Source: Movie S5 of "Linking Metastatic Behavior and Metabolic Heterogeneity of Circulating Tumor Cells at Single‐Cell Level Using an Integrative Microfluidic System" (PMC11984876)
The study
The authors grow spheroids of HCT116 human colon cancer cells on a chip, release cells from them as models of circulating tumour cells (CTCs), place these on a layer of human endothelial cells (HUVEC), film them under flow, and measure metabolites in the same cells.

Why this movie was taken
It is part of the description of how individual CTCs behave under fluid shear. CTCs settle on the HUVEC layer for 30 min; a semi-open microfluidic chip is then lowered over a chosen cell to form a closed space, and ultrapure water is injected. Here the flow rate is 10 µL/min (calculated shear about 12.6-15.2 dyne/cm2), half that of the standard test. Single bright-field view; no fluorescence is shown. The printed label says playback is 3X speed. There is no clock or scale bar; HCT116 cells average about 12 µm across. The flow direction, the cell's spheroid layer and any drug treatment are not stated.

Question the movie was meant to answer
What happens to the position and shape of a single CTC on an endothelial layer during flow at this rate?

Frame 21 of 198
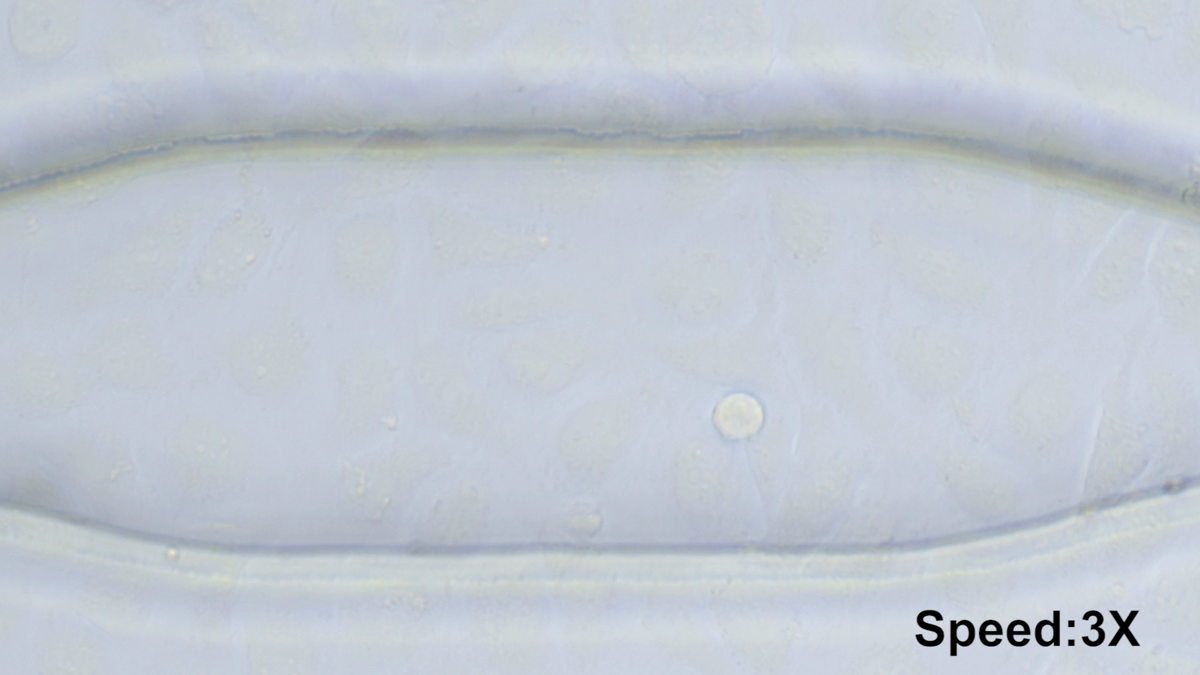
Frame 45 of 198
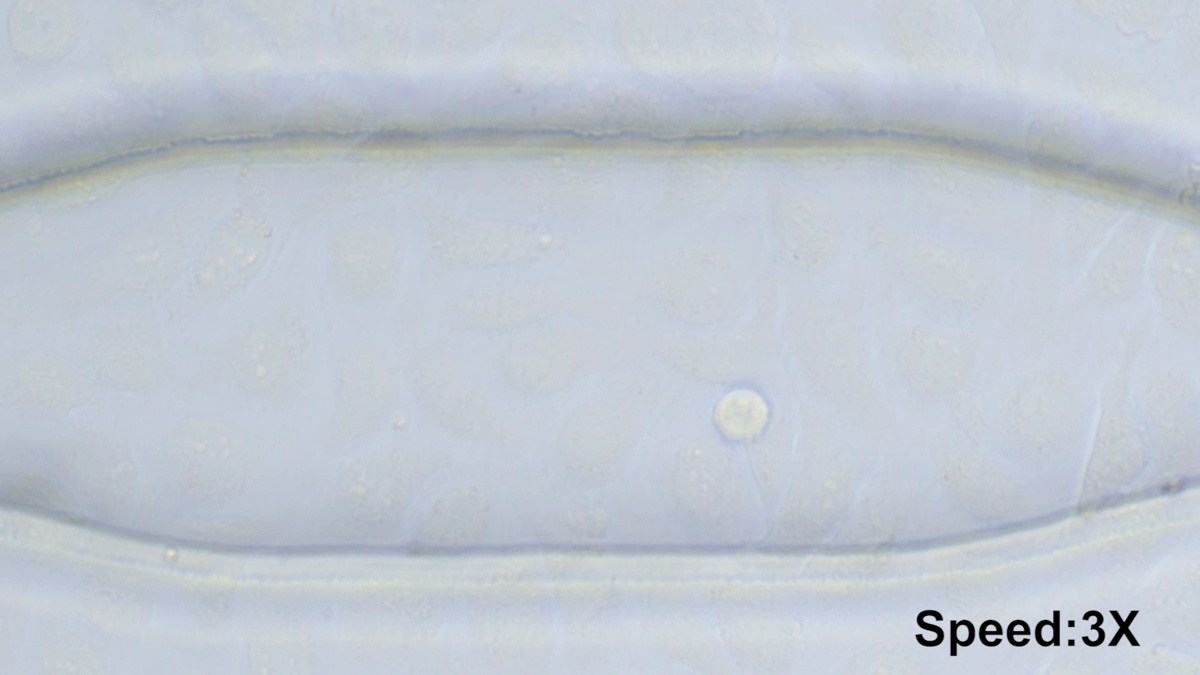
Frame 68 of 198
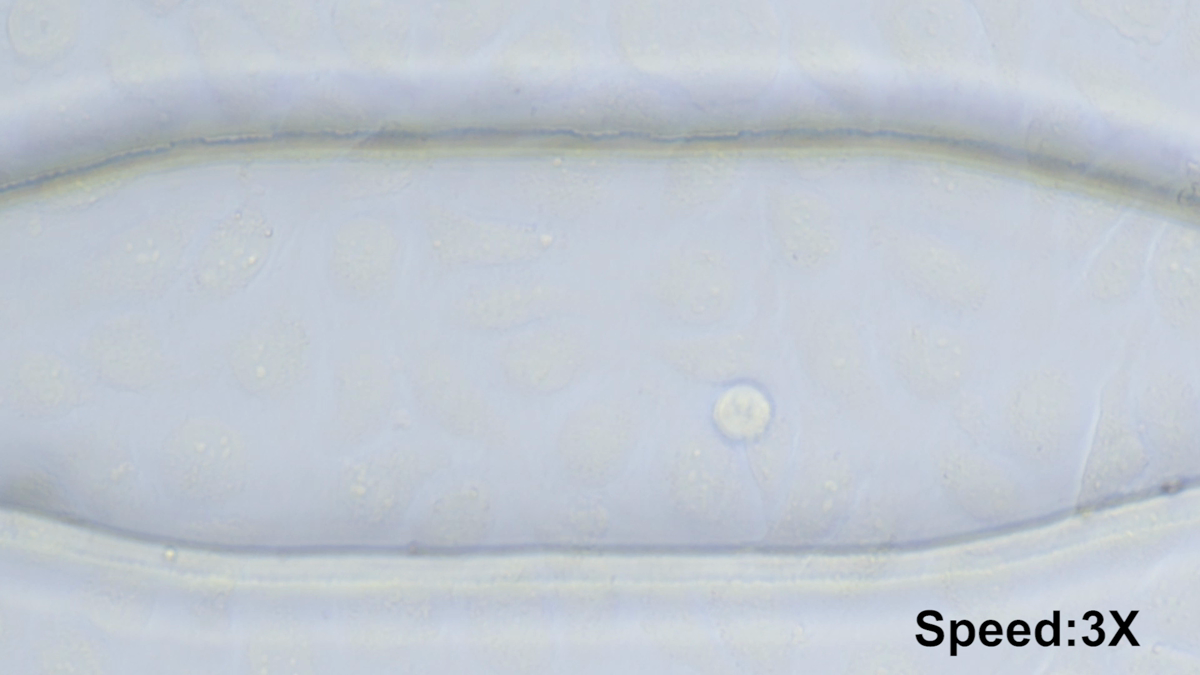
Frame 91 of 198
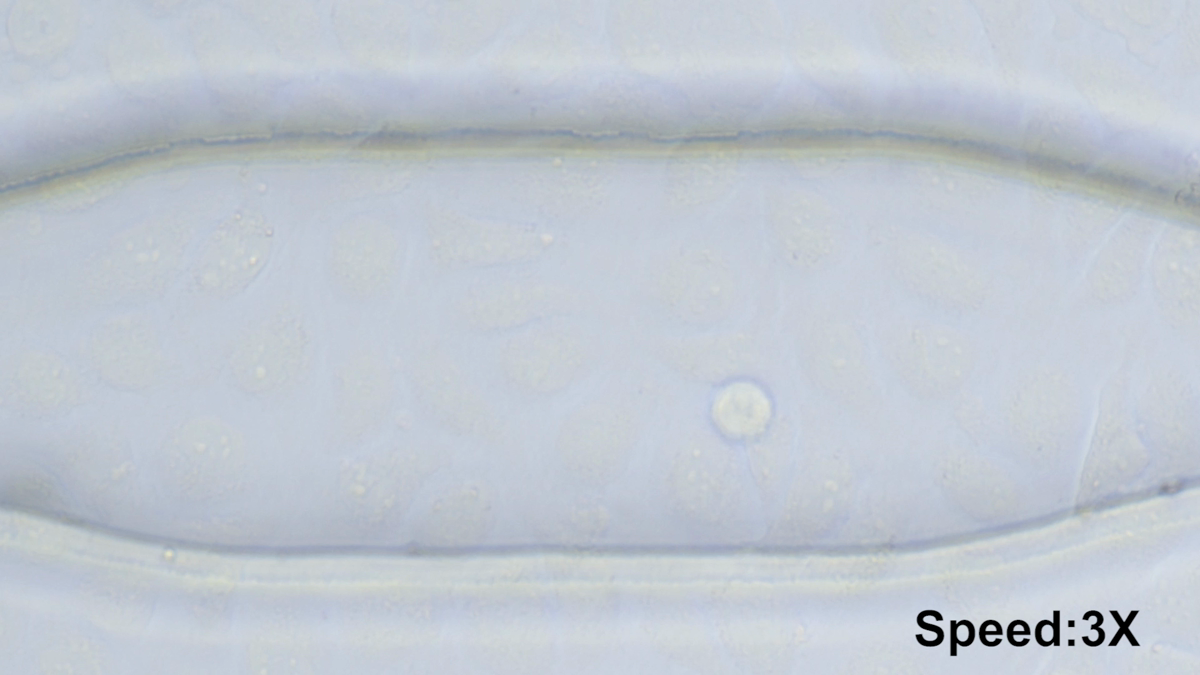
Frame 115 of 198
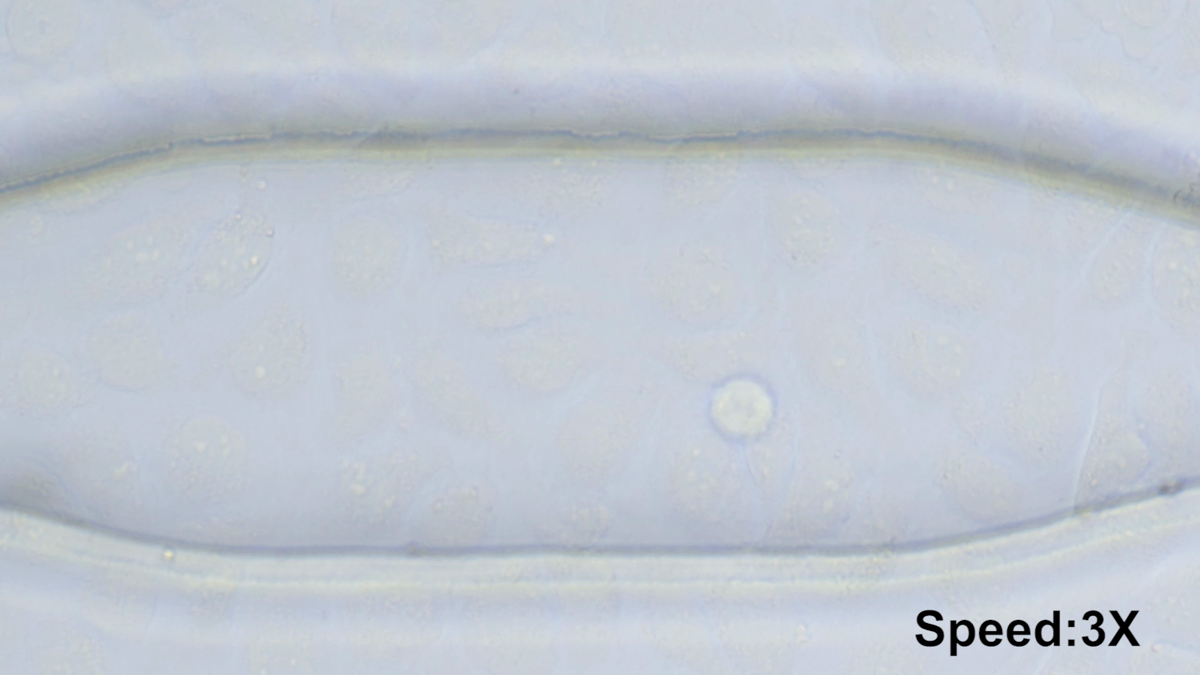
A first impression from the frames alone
Early sideways drift fits swelling around an off-centre anchor. Seen: up to frame 139 the centre moves about 2-3 µm, mostly across the chamber rather than along it, while the endothelium stays still. The edge nearest the wall advances less than the opposite edge. Derived: a roughly 29% widening of a 12 µm cell adds about 1.7 µm to its radius, so a cell pinned at one edge would shift its centre by nearly this amount. Inference: the adhesive contact may be eccentric, on the side where the two converging lines meet the cell. Uneven swelling would then reveal the anchor without any label. The observed drift is somewhat larger than this model predicts, so some tilt or slip may be added.

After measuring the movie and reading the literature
Swelling tumour cell drifts; off-centre anchor unproven
One tumour cell swelling in water on a blood-vessel cell layer shifts 2-3 micrometres across the chamber, but its near edge retreats rather than staying pinned, and upward shifts during growth are seen in 4 of the 5 movies (6 of 7 cells, three of them joined), so the shift does not show where the cell is anchored.

What could not be tested, or failed, comes first. The anchor idea needs a fixed point on the cell's rim, and over the whole window there is none. The contact itself cannot be seen in bright field, no movie shows swelling without flow, and Fig. S11, the one figure of this experiment, could not be opened.

The observation, in one cell, is sound. Its outline grows by about 28-32% while its centre moves about 3 µm, mainly across the chamber and away from the nearer wall. The mottled interior, registered without using the outline, moves about 2.3 µm the same way with almost no in-plane rotation. The endothelium's bulk movement is small and was corrected, though patches shift a little.

The far edge advances 15-18 px. The near-wall edge stays still until about frame 60, then retreats 3-5 px. A rim-pinned cell can move its centre by no more than its gain in radius; here the ratio is 1.4-1.8. Movement along the chamber goes forward, pauses and resumes while radius only rises. The two fine lines are borders between endothelial cells that converge near the wall, not on the tumour cell.

Counting all five movies, upward drift during growth is seen in four, or 6 of 7 cells, but three of those cells are joined. A private anchor need not point the same way each time. Two results speak against a constant common bias as well: Movie 1's cell goes down about 4 px, and Movie 2's goes down about 10 px while rolling early, leaving almost no net change. The main cell also stalls in y between frames 140 and 176 although it still grows. A lower edge that is nearly still recurs only in Movie 4.

Optics may add a share. On refocusing, cell and endothelium both shift up and right by about 5 px, the direction of the drift. If 3 px of the drift were optical, the y slope would fall to about 0.9, within the anchor limit, so the ratio alone cannot exclude an anchor.

I favour, at about 45%, a loosely held swelling cell that creeps or tilts; that mechanism is inferred. An anchored first phase remains possible. The paper describes the enlargement as deformation without detachment and, in the passages read, no drift. The nearest outside paper opened finds that grip weakens as lightly attached cells swell, which fits creep. What is left as new is a measured drift in one cell, of small interest.

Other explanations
1. Swelling around an eccentric anchor at the near rim (first reader), about 15% as main cause. For: lower edge still to frame 60; Y-r correlation -0.99; Movie 4's lower edge moves only -2.8 px for +5.7 px radius. Against: slope above 1, retreat, x not following radius; lower edge retreats more in Movies 2 and 3 (about 4-12 px, derived). Caveat: subtracting an optical shift of about 3 px would bring the y slope to about 0.9, so the slope test alone is not decisive. Also, a flat contact beneath a sphere would not pin its equatorial outline.
2. Optical shift from the rising mid-plane, about 20% as main cause, likely a part. For: on refocusing, cell and endothelium images both move up-right about 5 px, the drift direction. Against: needed a gross refocus with contrast change; drift per radius differs between movies. Comparing frames 140 and 176 at similar focus does not remove a growth-linked shift. Not calibrated in µm, so size untested.
3. Pushed by one or two endothelial bulges (left and lower edges both still in frames 21-45), about 15%. No height data; untested.
4. Registration or halo artefact, about 5%: texture gives most of the same drift.

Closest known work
PMC11984876 (opened, source): same movie; reports enlargement and stable adhesion. Left as new: the measured drift and retreat of the near edge in one cell.
PMC10579240 (opened, passages), nearest outside paper: traction of slightly adherent cells falls as they swell and points to the centre of the interface. Same: swelling weakens the grip, compatible with creep. Differs: 200 mOsm, no endothelium, no eccentric anchor or centre drift in passages read.
PMC11592243, PMC11257839, PMC4623601 (search abstracts only): adhesion and motion under shear, and tumour cells at endothelial junctions; no swelling drift seen in the abstracts.
Keyword searches found no paper locating a contact from swelling drift; weak evidence of absence.

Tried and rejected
Rim-only artefact (texture gives most of the drift). Whole-field drift (corrected). In-plane spin (-1 deg). 'Two lines converge on the cell': crops show borders between endothelial cells, as across the whole monolayer at frame 158; one touches the lower rim, the other passes the right side, and they meet about 90 px away near the wall. First tracking of Movies 1 and 4 had wrong seeds (residuals mostly 2-6 px) and was repeated. Not used: Movie 4 fits before frame 80 (inverted contrast, residual 4-5 px) and the first Movie 3 point (unsettled fit). My own idea of a constant upward bias is narrowed by Movie 1 and early Movie 2.

